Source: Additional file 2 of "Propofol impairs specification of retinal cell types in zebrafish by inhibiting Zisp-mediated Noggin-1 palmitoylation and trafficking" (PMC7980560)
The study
The authors keep zebrafish embryos in water containing the intravenous anaesthetic propofol and test what this does to development of the retina, using histology, marker staining, gene expression and a visual behaviour test.

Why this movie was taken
It is part of the test of retinal function, in which the first response of larvae to live prey (paramecia) is compared between control and propofol-treated fish. This file shows the treated group (5 µg/ml propofol; the methods give immersion from 10 to 48 h postfertilization) at 6 days postfertilization; the control group is in a separate movie. Single panel, larvae free to swim in a dish with paramecia, no fluorescent marker. The methods do not describe how this movie was recorded. The box at lower right reads "100 像素" (100 pixels), so there is no physical scale. No clock is printed and the frame interval is not given.

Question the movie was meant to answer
How do the eyes and bodies of propofol-treated larvae move when prey is present?

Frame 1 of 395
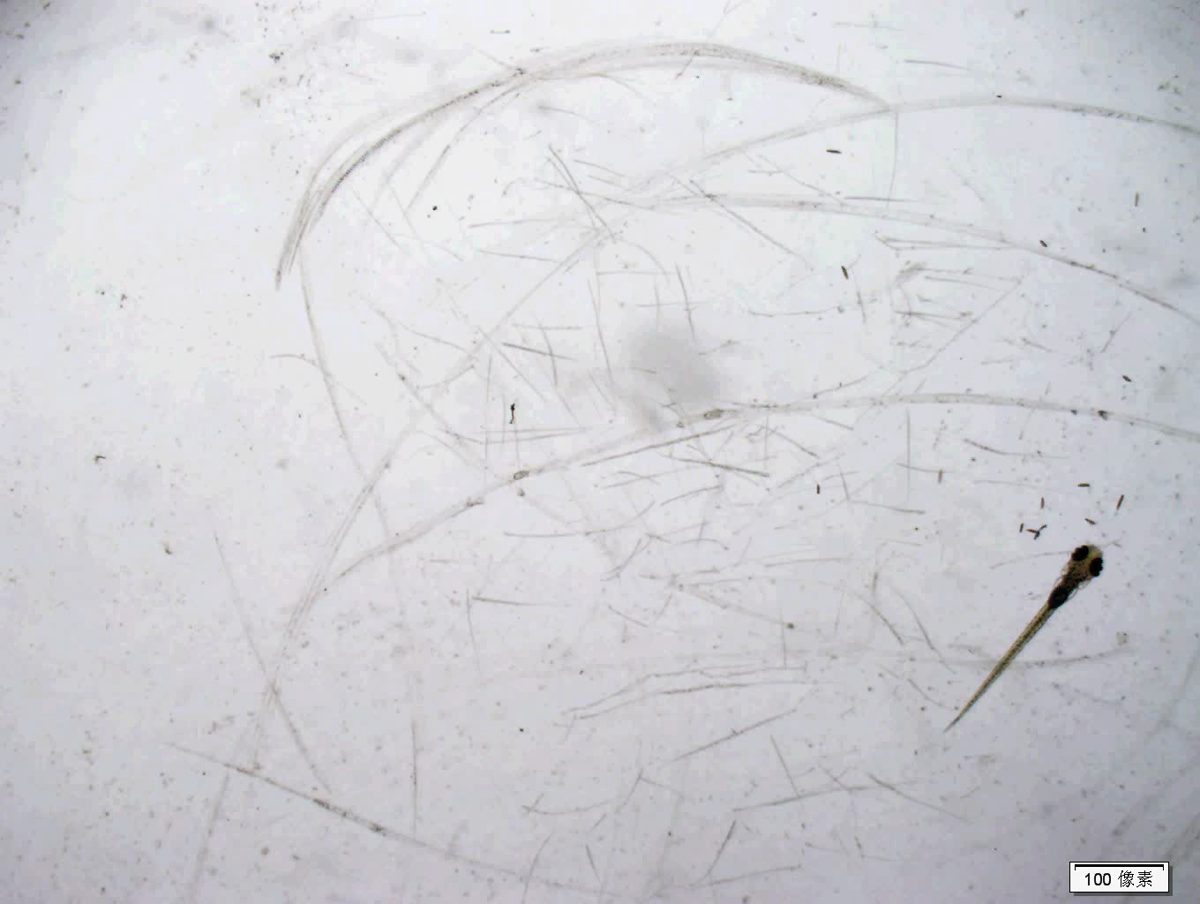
A 6-day zebrafish larva shares the dish with paramecia, prey it must find by eye. In normal larvae, cones (UV cones especially) detect these small moving targets, and retinal ganglion cells carry the signal to the optic tectum and pretectum. Brainstem and spinal circuits then converge the eyes, bend the tail to turn the fish toward the prey, and drive a short capture swim. Eye convergence marks the start of a hunt because it brings the prey into both eyes' view [PMC6783268]. Propofol mainly strengthens GABA-A receptor inhibition, but exposure ended at 48 h, so the test is probably of lasting developmental effects on this visual-to-motor pathway rather than of sedation.

The larva now holds its trunk and tail straight, with no turning bend. The dark body behind the head is probably the gas-filled swim bladder, which would let it hover. Several rod-shaped paramecia lie just ahead and to one side of the head, within likely striking distance, so prey is available. Both eyes are darkly pigmented ovals whose long axes tilt inward by about 30 degrees in total. The control larva in the companion movie rests near 30 and rises to roughly 55 to 75 while hunting, so this fish's eyes are in the unconverged position. A single frame cannot separate rest from gliding or show whether the larva has detected the prey.

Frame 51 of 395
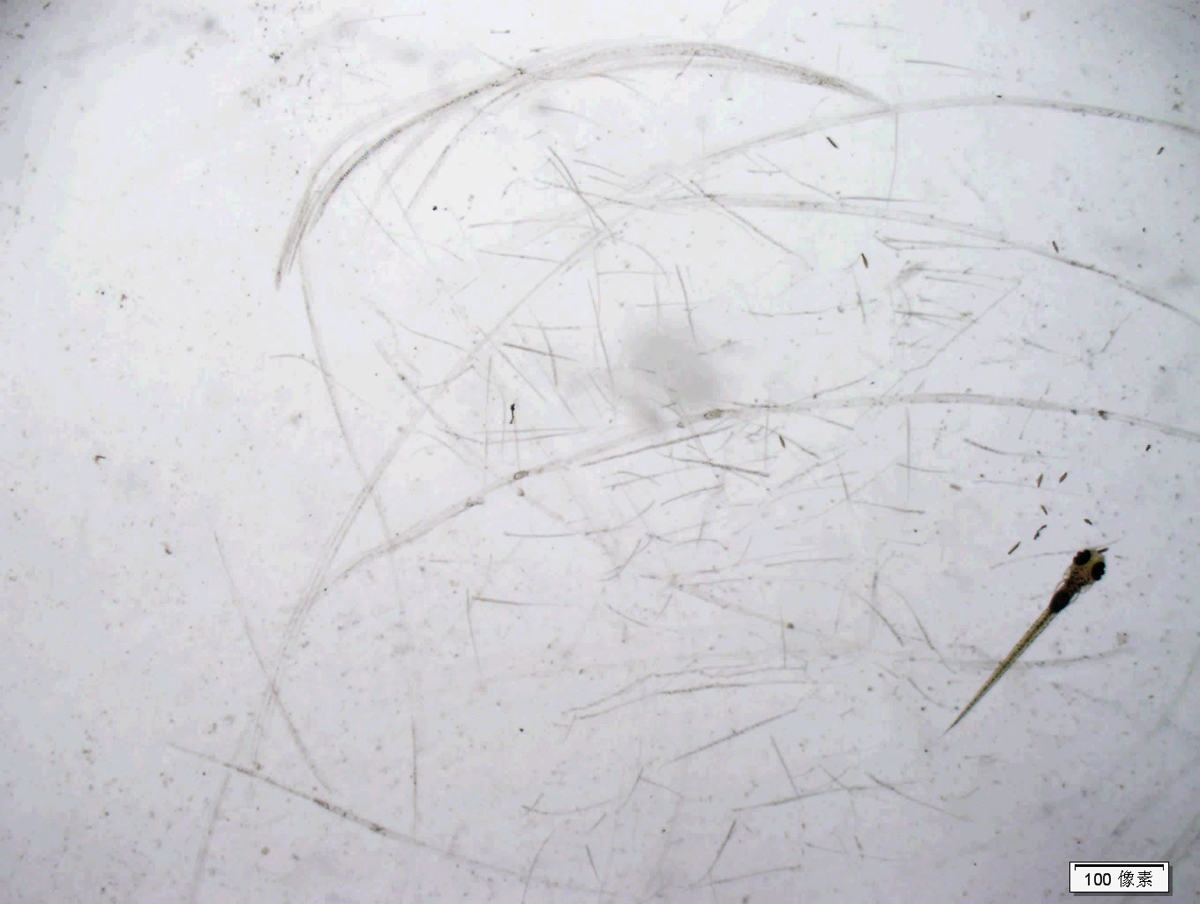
The larva holds still while prey moves within reach, so nothing here shows the hunting circuit turning vision into action. The paramecia swim by beating cilia, turning and changing places around the front of the head, and one ends up almost against the snout beside an eye. Throughout, the trunk stays straight and the tail tip stays put, with no orienting bend, approach or capture swim. The eyes barely rotate: their total inward tilt stays between about 25 and 30 degrees, so the convergent eye movement that opens a hunt does not occur.

Moving prey so close should be a strong stimulus, and the lack of response would fit poor retinal detection or failed transmission to the tectum. It also fits low hunting drive or an ordinary pause, since normal larvae swim in separate bouts and the control larva also keeps its eyes unconverged for a long stretch before hunting. A motor deficit is possible too. Most paramecia travel only a few of their own lengths, so the interval may be just a second or two, too short to call a deficit.

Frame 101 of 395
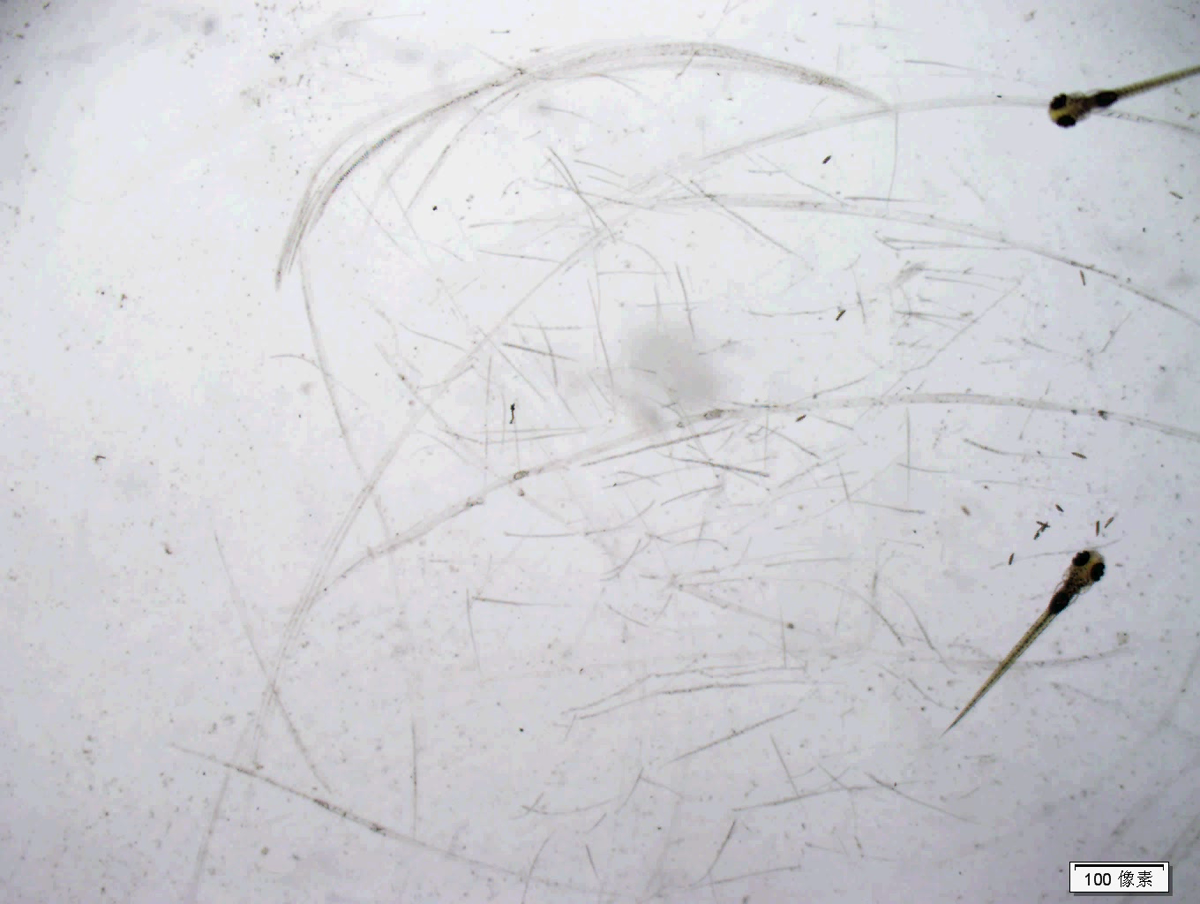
A second treated larva swims into view headfirst, showing that spinal and hindbrain swimming circuits can still propel at least this fish. Over the last few frames it advances by just under half a body length, and its trunk now looks nearly straight, so any tail beats fell between the frames seen. No paramecium lies close in front of its head and its eyes stay unconverged, with about 30 to 37 degrees of total inward tilt, so this is probably routine swimming rather than a hunt.

The first larva stays in place with a straight tail and unconverged eyes while paramecia keep milling around its head. The one against its snout seems to move off, and others pass just ahead without an orienting turn or strike. The longer stillness adds some weight to an unmet visual stimulus or low hunting drive. The newcomer's swimming argues against group-wide immobility, but cannot exclude a motor problem in the first fish.

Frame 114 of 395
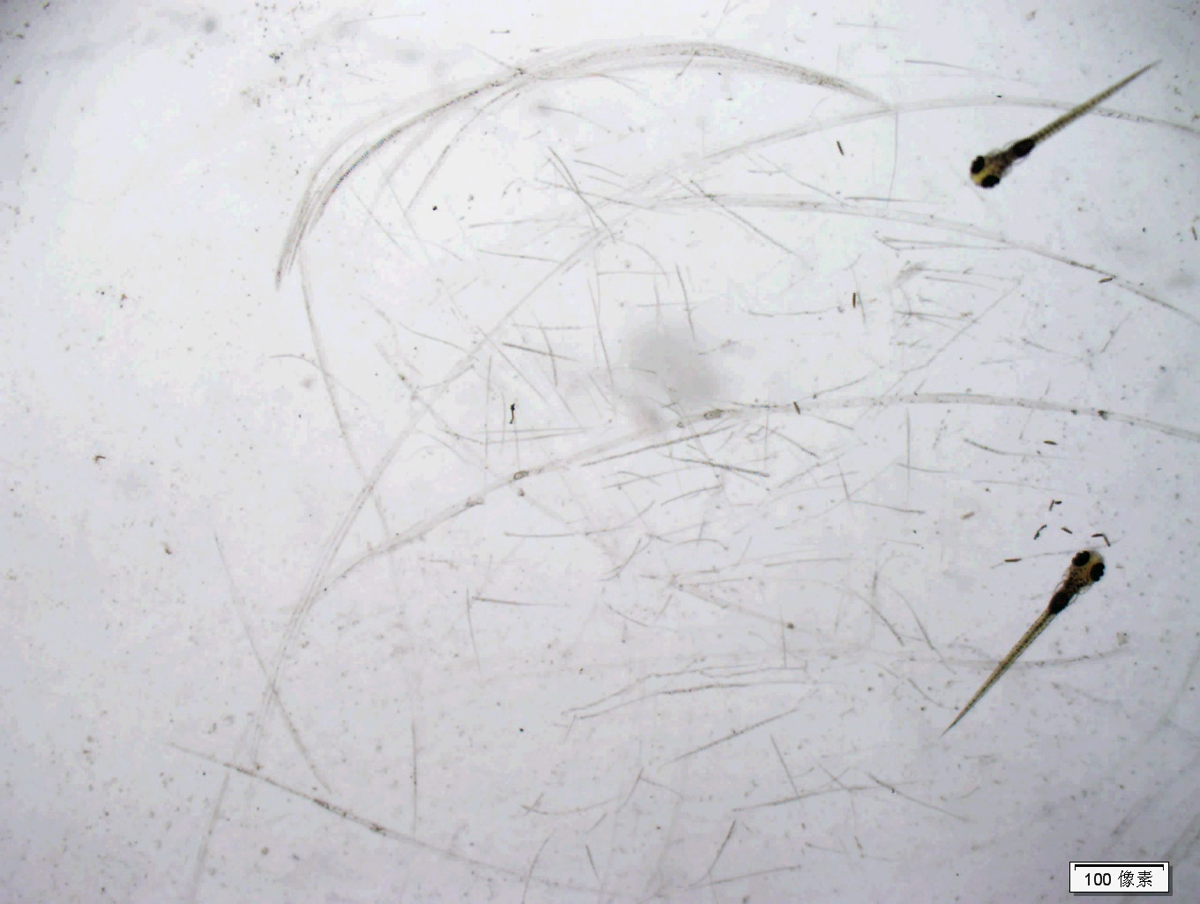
The second treated larva produces a discrete swim bout: after holding position, it throws its trunk and tail into a marked bend, then moves forward about 0.4 of a body length. It ends straight again, with its heading turned left by roughly 15 to 20 degrees. Its hindbrain and spinal circuits can therefore drive bending, steering and a stop. About every second frame of this file repeats the one before, so the bend is caught only once and the pause may look longer than it was.

The turn points it somewhat more toward a distant paramecium, but none lies within close striking range and it does not strike. Its eyes move from about 35 to under 30 degrees of total inward tilt, the opposite of convergence. A routine turn is therefore more likely than a hunt.

The first larva still does not move, while about half a dozen paramecia rearrange around its head, some close to the snout. Its eyes stay unconverged. This unanswered prey still fits poor visual drive or low motivation, but one fish over this interval cannot separate them.

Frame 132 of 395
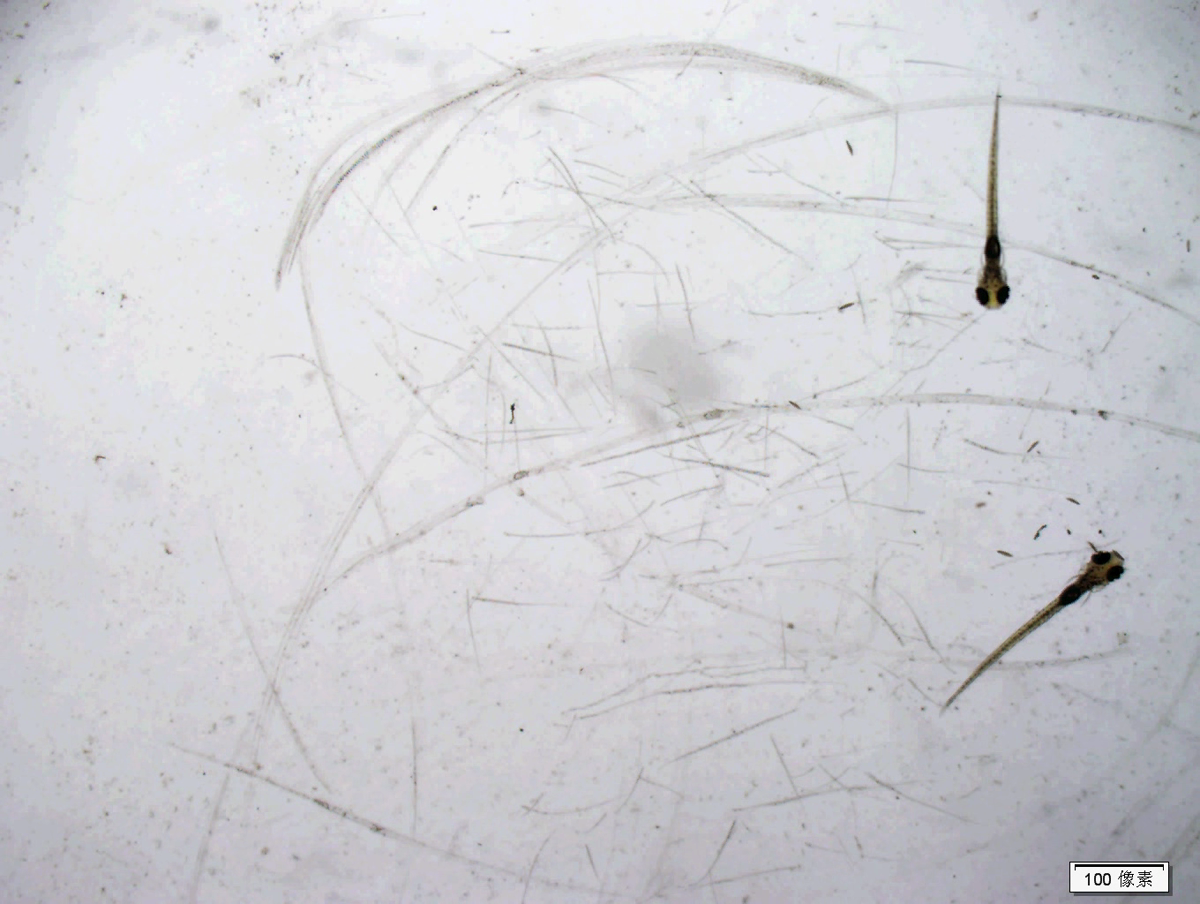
The first larva moves for the first time, so its motor circuits can produce a turn, and total paralysis no longer explains its earlier stillness. After holding position, it bends the rear of its tail strongly to the right, swings its head only about 10 degrees to the right and edges forward about a tenth of a body length. Both eyes rotate rightward together, the left eye nasally and the right eye temporally by a dozen degrees or so. In normal larvae such conjugate saccades accompany turns to the same side and shift gaze [PMC7618497]. Most paramecia were on its left, but one or two had drifted close on the right. Orienting is therefore possible, and tail-weighted bends do occur in prey tracking, but total inward tilt stays near 23 degrees, so the fish redirects its gaze without converging its eyes as a hunt would require.

The second larva glides slightly forward, holds, then turns left by about 55 degrees with a shallow S in its tail and ends about half a body length on, straight. That takes it away from the paramecium it had been roughly facing. Its eyes stay unconverged too, so its earlier turn probably did not begin a hunt and routine exploratory turning is more likely.

Both fish start moving in the same recorded step, so a shared trigger such as vibration is possible, as is coincidence.

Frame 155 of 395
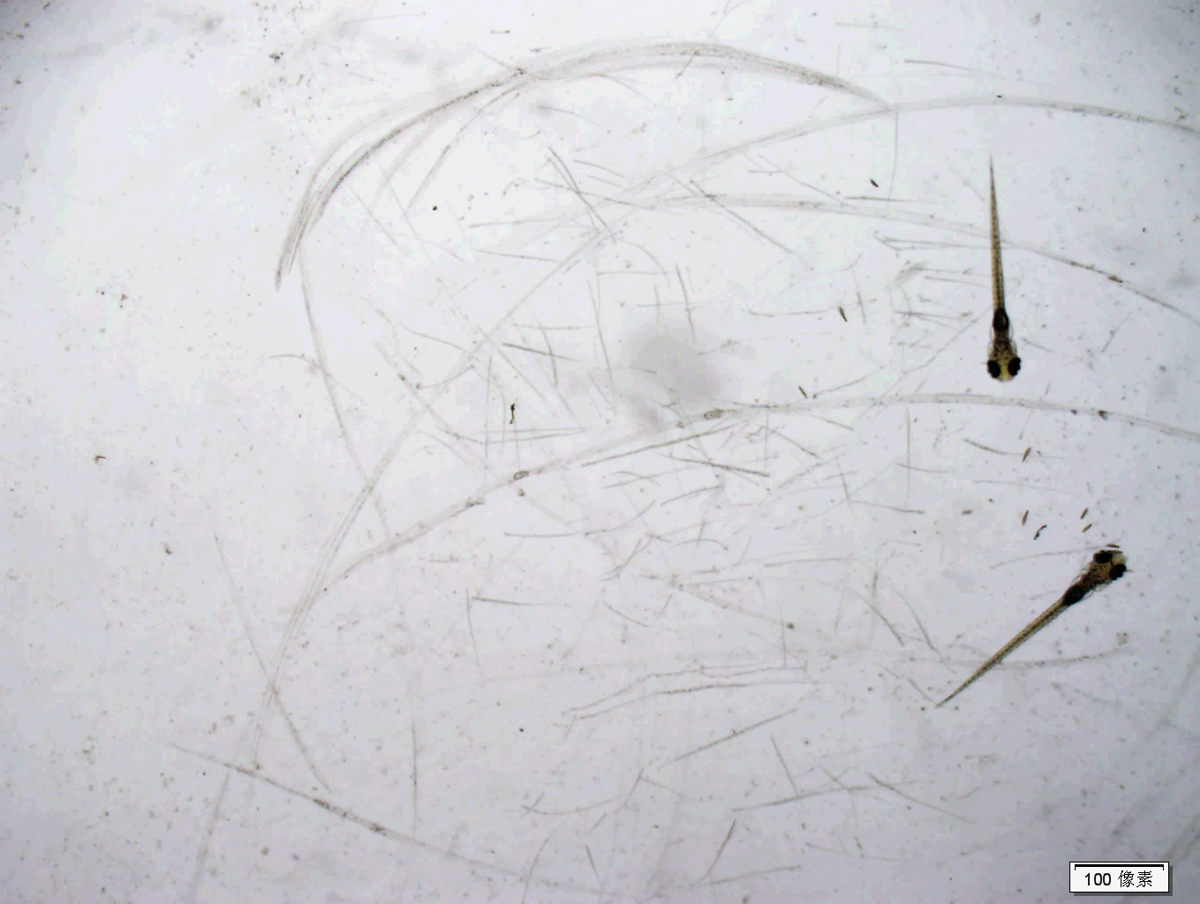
The second larva makes a forward swim bout: its body coasts to a near stop, its tail takes on a shallow S shape, and it glides ahead, then settles with a straight trunk. Opposite bends at two levels of the tail point to a wave of alternating left-right muscle contraction, which spinal circuits produce in larval zebrafish. Its head advances about a third of a body length overall and the heading changes only slightly, unlike its earlier turns, so this treated fish has both turns and forward swims available.

The bout brings it to about a third of a body length from a paramecium almost straight ahead. However, it stops short with no strike, and its eyes hold a steady 30 to 35 degrees of total inward tilt throughout. Without the convergence that accompanies prey tracking, routine swimming is the better explanation.

The first larva's remaining bend relaxes early, then it stays put with its gaze still shifted to the right and its eyes unconverged. Paramecia keep shifting beside its head, one nearly touching the eye and snout, without a capture swim. Its turn therefore has no visible hunting follow-up, though weak vision and low motivation remain inseparable.

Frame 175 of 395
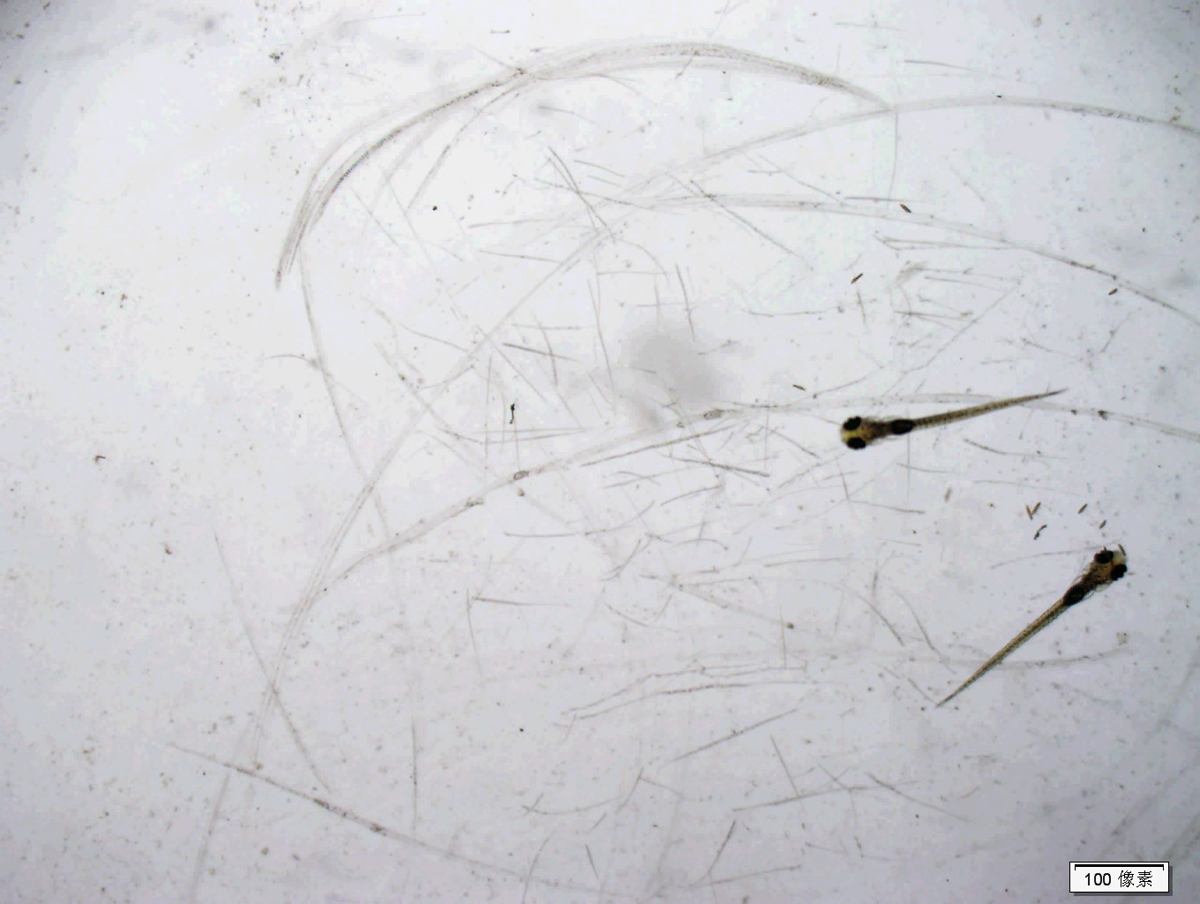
The second larva bends its whole body into a deep C, with the tail curled forward on its right, and swings about 120 degrees to the right. It comes out straight with its head about one body length away. Such a bend needs strong contraction of trunk muscle on one side, so hindbrain steering and spinal drive can produce vigorous turns in this treated fish. Before this it turned roughly 35 degrees left and held nearly still.

The left turn takes it off the paramecium ahead, weakening the approach idea. With that turn its right eye swings nasally, raising total inward tilt from about 33 to 43 degrees, and the tilt falls back to about 32 as the fish leaves the C. This stays below the 55 degrees or more of the hunting control larva, so it is probably a gaze shift linked to the turn, though a weak, brief convergence cannot be excluded. In normal larvae, prey-orienting turns usually use finer, tail-weighted bends, so this C is more like an escape or large reorientation. No trigger is visible and the speed is unknown, so neither is established. A paramecium now lies to its right and slightly ahead, and no strike follows.

The first larva stays straight throughout, even with paramecia at its snout. Its lack of movement argues somewhat against a strong shared vibration, while poor vision and low motivation both remain possible.

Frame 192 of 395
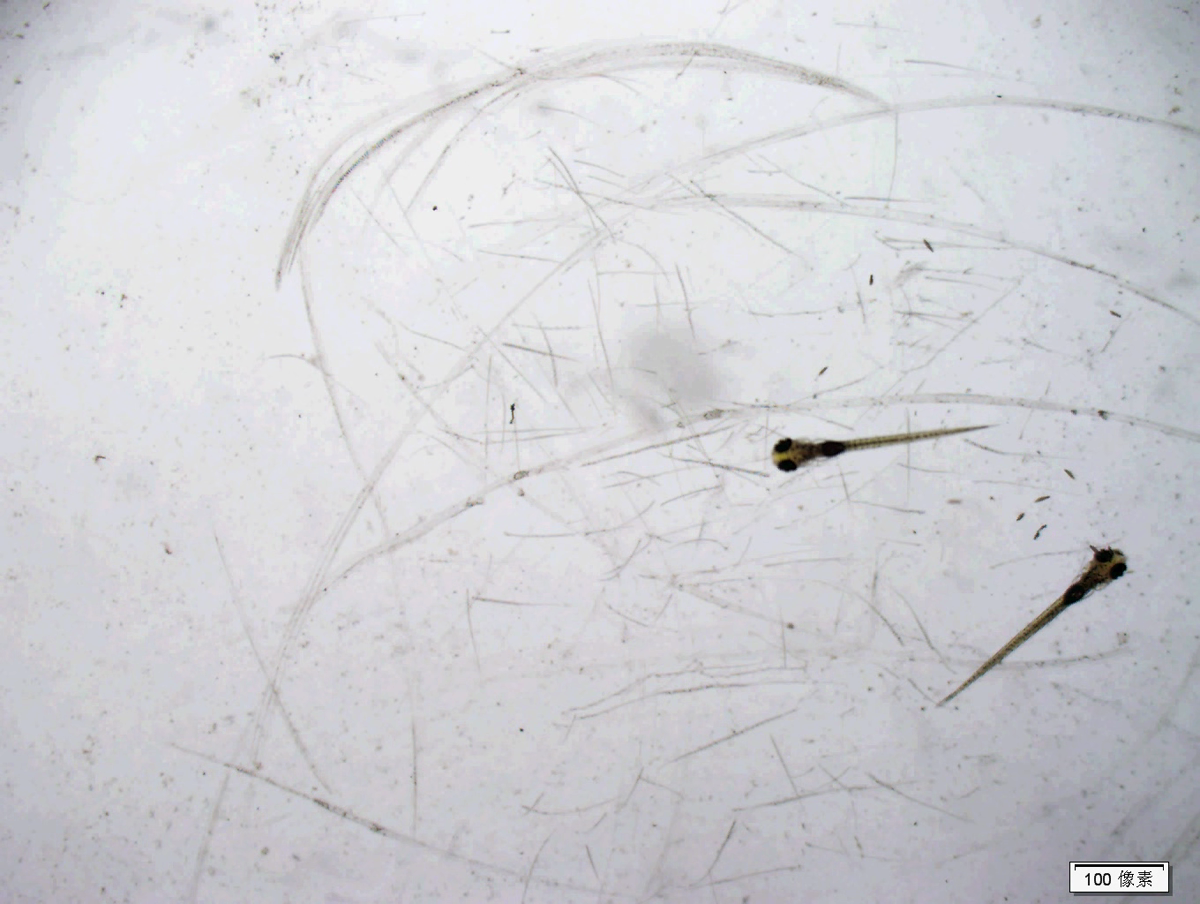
The second larva is coasting out of its C-shaped turn. Its trunk and tail stay nearly straight while it slides forward about a third of a body length, quickly at first and then ever more slowly, as expected when swimming muscle has stopped driving the tail and water drag takes over. The heading shifts by only a few degrees. With no sustained swimming after the bend, a prolonged escape is less likely, though a brief startle or routine turn remains possible.

The paramecium ahead and to its right turns and swims back alongside as the fish glides on, ending beside and slightly behind the head. The larva neither turns after it nor strikes, so the big turn has no visible hunting follow-up.

The first larva keeps still while another paramecium swims in until it nearly touches the left eye and snout. So close, it may fall outside the useful visual field, so this lack of response says less about vision than ignoring the others slightly farther away.

